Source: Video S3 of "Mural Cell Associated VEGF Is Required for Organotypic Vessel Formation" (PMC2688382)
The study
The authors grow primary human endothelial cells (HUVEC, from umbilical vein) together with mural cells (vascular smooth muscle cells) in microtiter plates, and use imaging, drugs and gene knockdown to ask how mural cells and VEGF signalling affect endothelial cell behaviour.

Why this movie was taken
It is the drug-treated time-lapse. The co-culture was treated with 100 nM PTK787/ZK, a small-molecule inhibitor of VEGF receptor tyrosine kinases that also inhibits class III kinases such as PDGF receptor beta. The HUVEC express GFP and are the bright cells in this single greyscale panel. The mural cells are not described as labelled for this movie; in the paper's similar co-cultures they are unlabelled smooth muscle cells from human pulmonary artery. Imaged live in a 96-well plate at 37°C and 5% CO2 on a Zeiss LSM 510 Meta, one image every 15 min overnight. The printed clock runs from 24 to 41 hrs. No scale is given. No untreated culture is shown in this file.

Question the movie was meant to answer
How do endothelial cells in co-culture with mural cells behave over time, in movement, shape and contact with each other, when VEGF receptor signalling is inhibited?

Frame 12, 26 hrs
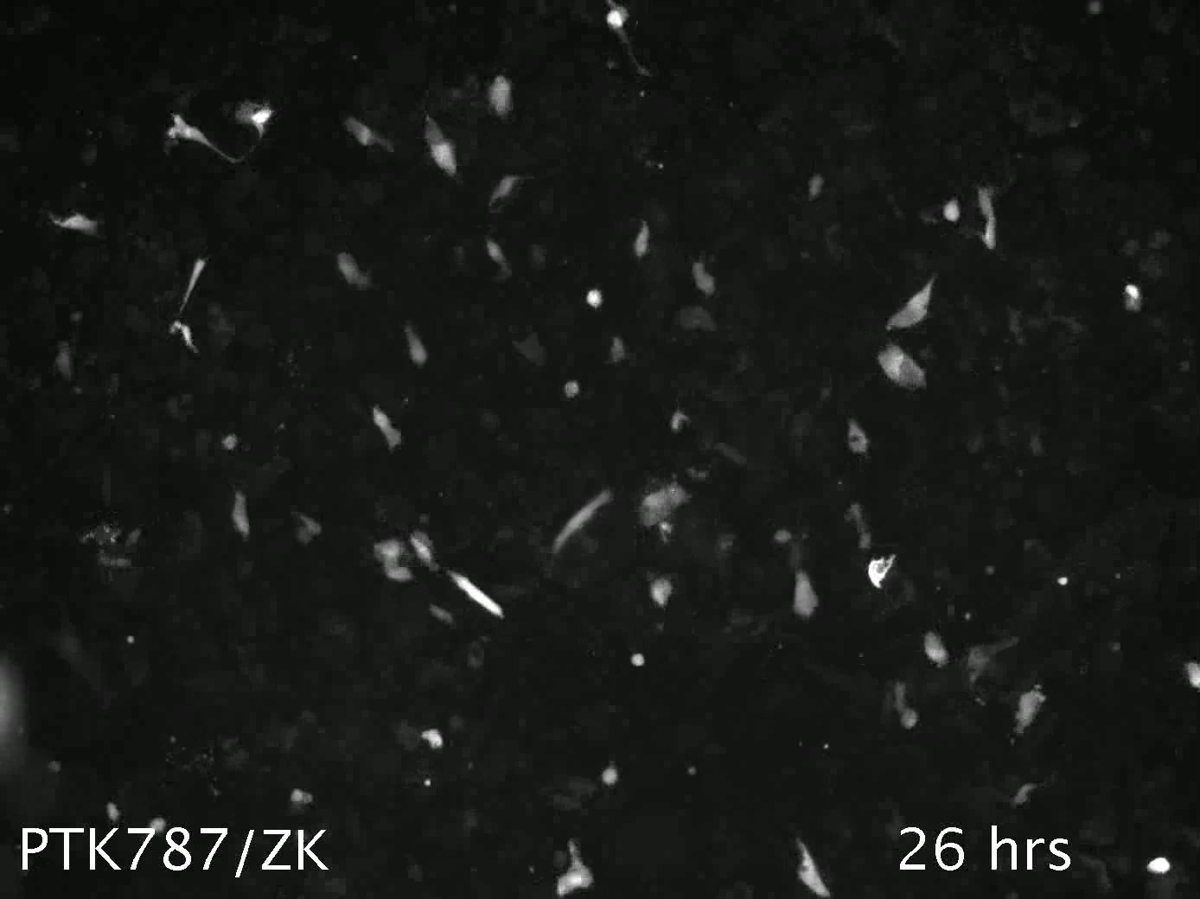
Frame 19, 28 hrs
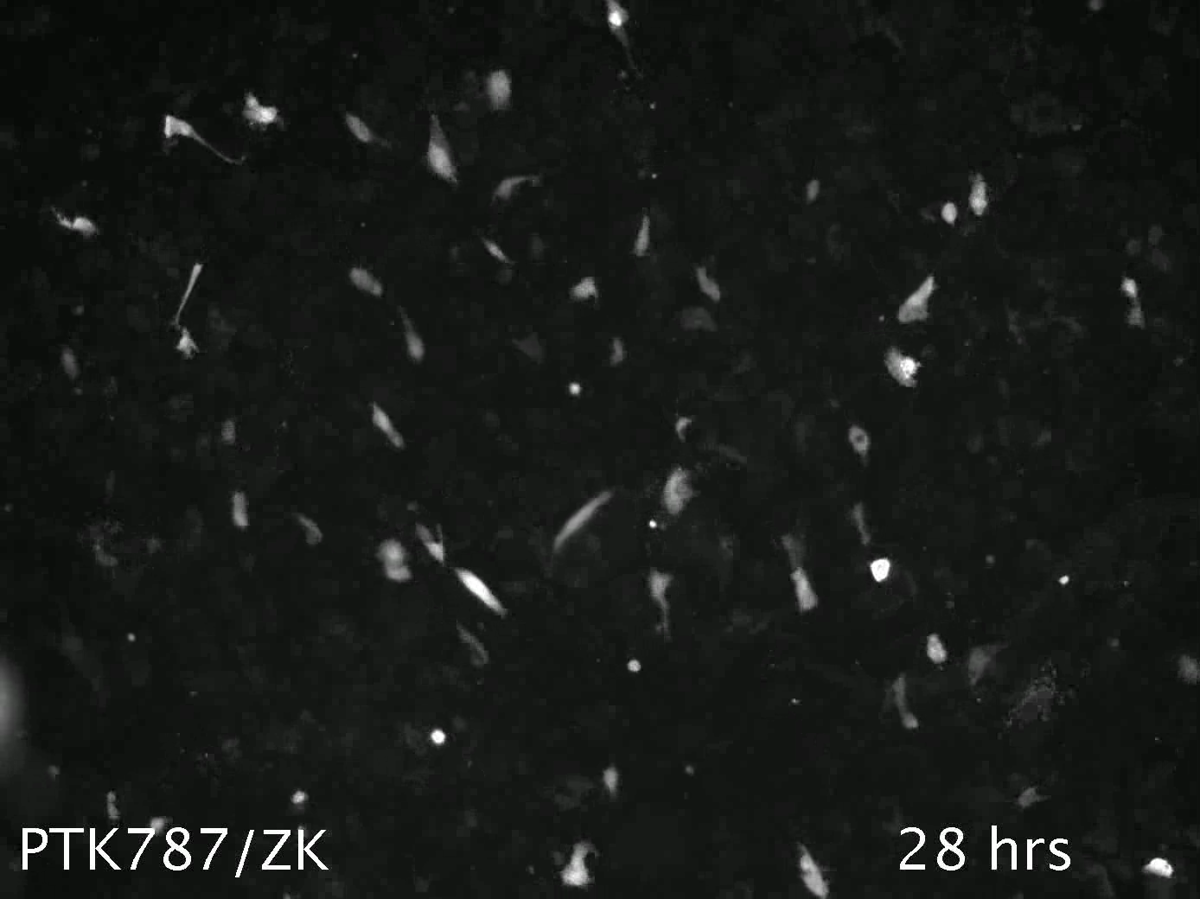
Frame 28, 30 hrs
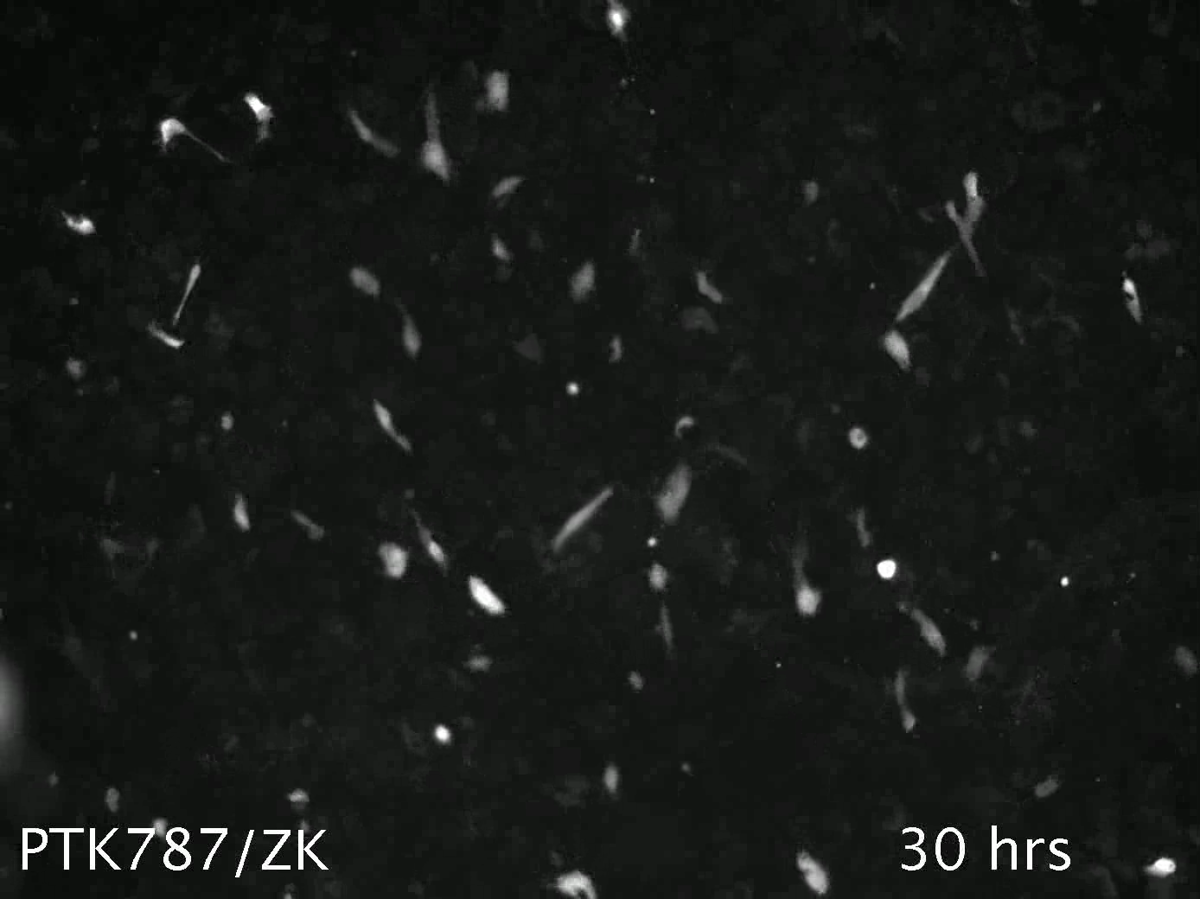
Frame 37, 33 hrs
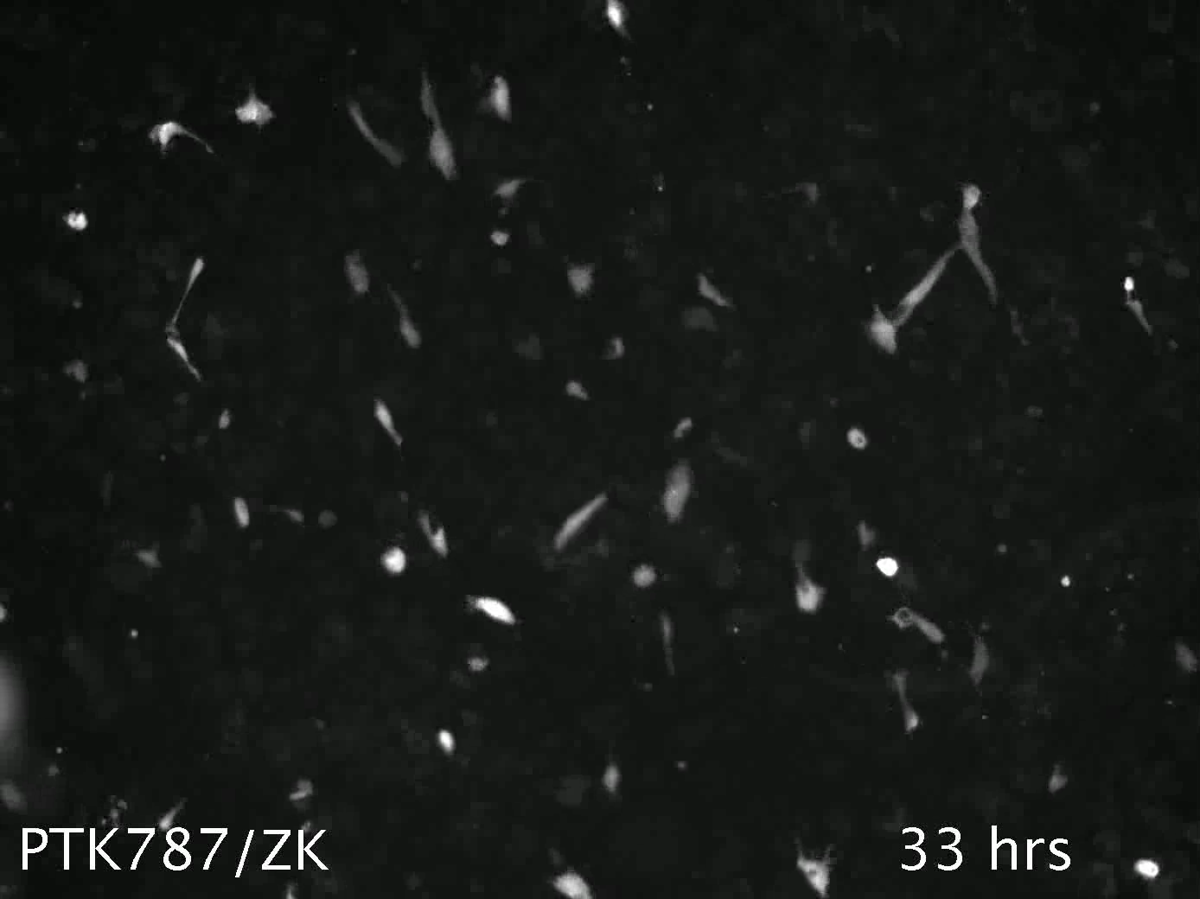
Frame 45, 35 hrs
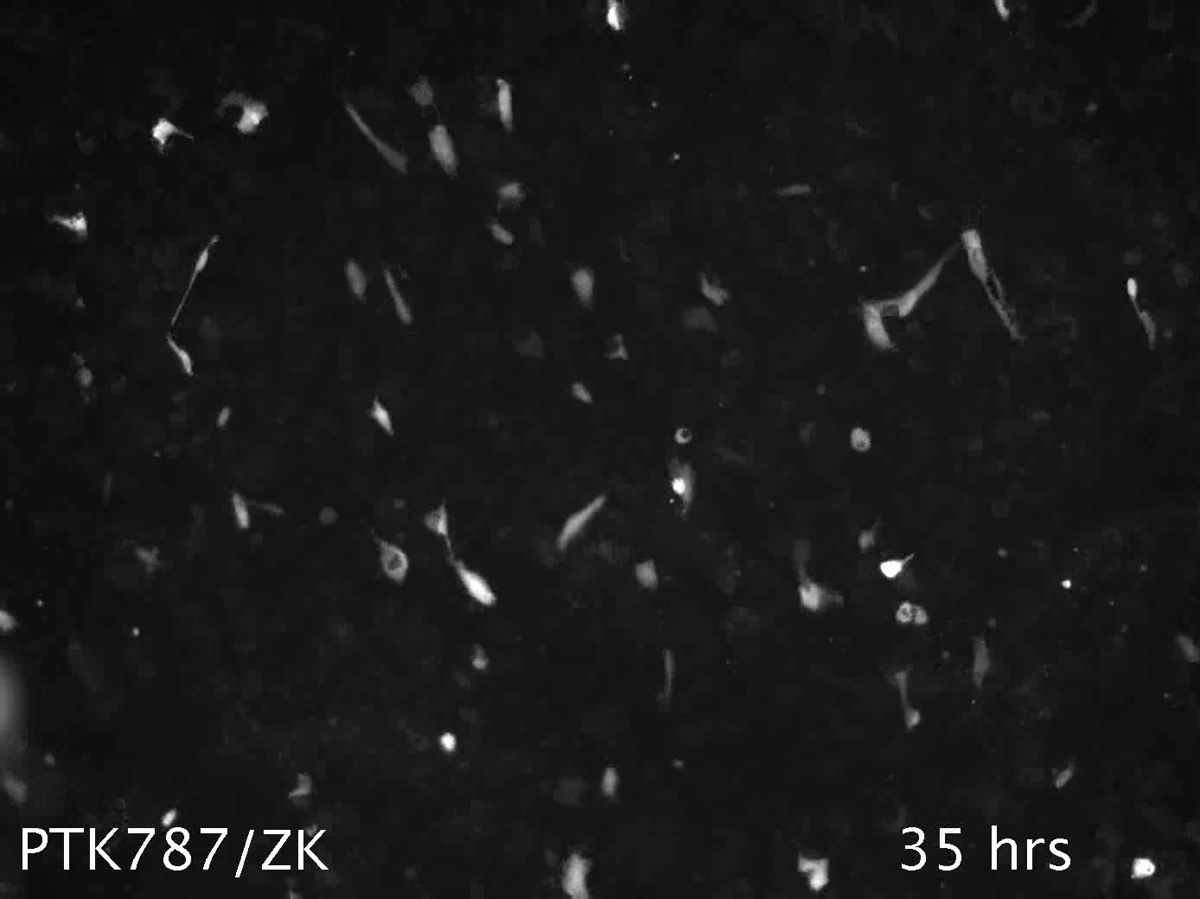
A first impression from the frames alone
A lingering cell fragment closes on a spread endothelial cell and seems to merge with it about two hours before a bright body appears at the same spot. Seen: a small round body below the outline breaks down at about 26 hrs and leaves one bright speck. The speck stays just off the outline until about 30 hrs, moves onto its edge by 32 hrs and lies inside it at about 33 hrs. At about 34.5 hrs a bright compact body appears at nearly that position, the spread part dims, and by about 36 hrs the body has gone. The notes describe the collapse but not the earlier approach of the speck. Known: endothelial cells and mural cells can take up apoptotic bodies. Inference: the outline may have engulfed debris, and a cell there later died or condensed. The two steps could be unrelated, because only overlap in projection is visible and the outline may contain two cells.

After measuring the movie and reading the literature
Drifting debris and a nearby cell's death coincide
A piece of cell debris drifts up to an endothelial cell and vanishes beside it, but it is never seen inside (1 of 1 case), and the cell collapse about two hours later looks like four other collapses, one of them in the untreated culture, none of which had a debris speck that bright beside it.

First, what could not be tested: whether the speck was above, below or inside the cell (no z), whether it was quenched, whether the death was apoptosis, and whether contact raises the chance of death.

The start of the observation holds. A small round body breaks down at frames 11-13 and leaves one bright speck, which wanders and lies against the left edge of the broad outline at frames 34-36. The end holds too: between frames 43 and 44 a saturated body appears within the outline, stays five frames and fades over frames 49-51.

The joining step fails. The spot the reader saw inside at 33 hrs was already inside in frames 35 and 36, while the speck was still outside, about 19-26 px away. The speck then vanishes in one interval. It carried about 8,000 grey units and the outline gained none, although the same kind of sum rises by 10,000 when the speck only touches the outline. This meets the reader's own condition for refutation. A second, fainter speck sweeps in from the lower right, reaches the lower tip at frame 41 and is still separate at frame 44.

The collapse is ordinary here. Four of four other collapses examined look alike: three in this movie and one in untreated Video S1, bright at frames 105-110 and gone at 111. None of the three treated cells had a spot as bright as the target's speck within 45 px in the preceding three hours. Two blobs in frames 8-12 and a dim cell left afterwards indicate that the outline held two cells, of which one died. Condensation followed by loss of GFP fits apoptosis and membrane rupture; this is inference, and for cell D the film ends before any loss.

Some measurements go the other way. Cell C had a faint speck near its outline, comparable with the target's second speck. Granules inside the target brighten from frame 35. The S1 cell's total rose on condensation, unlike cell B's. Against a trigger, debris lay beside the same outline in frames 5-21 without collapse, and of 33 automatic contact groups only the target's preceded a detected collapse within 2.5 h, with one more at 3 h; that survey is rough.

The nearest opened paper shows neurons dying after touching corpses, 21 of 26. One coincidence does not extend this to endothelium. The source paper calls treated cells viable and reports no observable apoptosis in S1; these few collapses qualify that modestly, without a rate.

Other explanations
(a) Engulfment with rapid GFP quenching, unrelated to the death: about 0.12. For: contact for 30-45 min, disappearance beside the outline, granules brightening from f35. Against: no spot ever followed into the cell; floating off or leaving focus explains the loss equally. Untestable here: no z, no pH reporter.
(b) Contact or engulfment triggers the death: about 0.05. For: order in time; the second speck touches 45 min before collapse; C had a faint speck nearby; a precedent exists in neurons (PMC3312890). Against: B has no separate speck, D none close in the 3.5 h before collapse except a score of 46 one frame before onset; debris already lay against the same outline during f5-21 without collapse for hours. An automatic survey gave 33 speck-next-to-outline groups; by position 1 of 33 (the target) precedes one of the four collapses within 2.5 h, and 1 more, near C, precedes it by 3 h. The survey is uncurated, counts cell tips as specks and ignores fates other than those four collapses, so it is weak evidence.
(c) Mitotic rounding: about 0.03. For: 75 min rounded, two lobes at f49. Against: lobes fade, no daughters spread, local total falls from 82k to 46-48k; ECs here hardly divide.
(d) Focus or codec jump: below 0.02. Local, at a non-refresh frame, five frames long.

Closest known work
Nearest, opened: PMC3312890: time-lapse, 21 of 26 neurons touching free-floating corpses die, mostly within four hours. Same order (contact, then death). Different: cell type, replication (here 1 case), and here other cells collapse without comparable bright debris. What is left as new: nothing shown.
PMC2364010 (opened): 100 nM PTK787 gives no caspase-3 processing or visible apoptosis in HUVEC with serum. Same drug, dose and cell type; monoculture, bulk assay.
PMC9025250 (opened): vatalanib at 1 uM in HUVEC-fibroblast co-culture blocks networks and gives clusters; no debris events in the passages read.
Abstract only: PMC5712531 and PMC4859537 (endothelial cells can take up apoptotic cells or debris); PMC8720079 and PMC12697764 (secondary necrosis after apoptosis).

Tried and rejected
A strict detector for new saturated bodies found only the target; a relaxed one found B, C, D and many drifting specks. The first S1 run was swamped by the segment change at frame 90; within one segment it gave 16 candidates, with one clear collapse and two clouds of fragments among the nine viewed. No death rate is compared between conditions. Row E of a check used wrong coordinates and was discarded. The contact survey is too uncurated for a rate of death with and without contact. The search in a check gave nothing relevant.

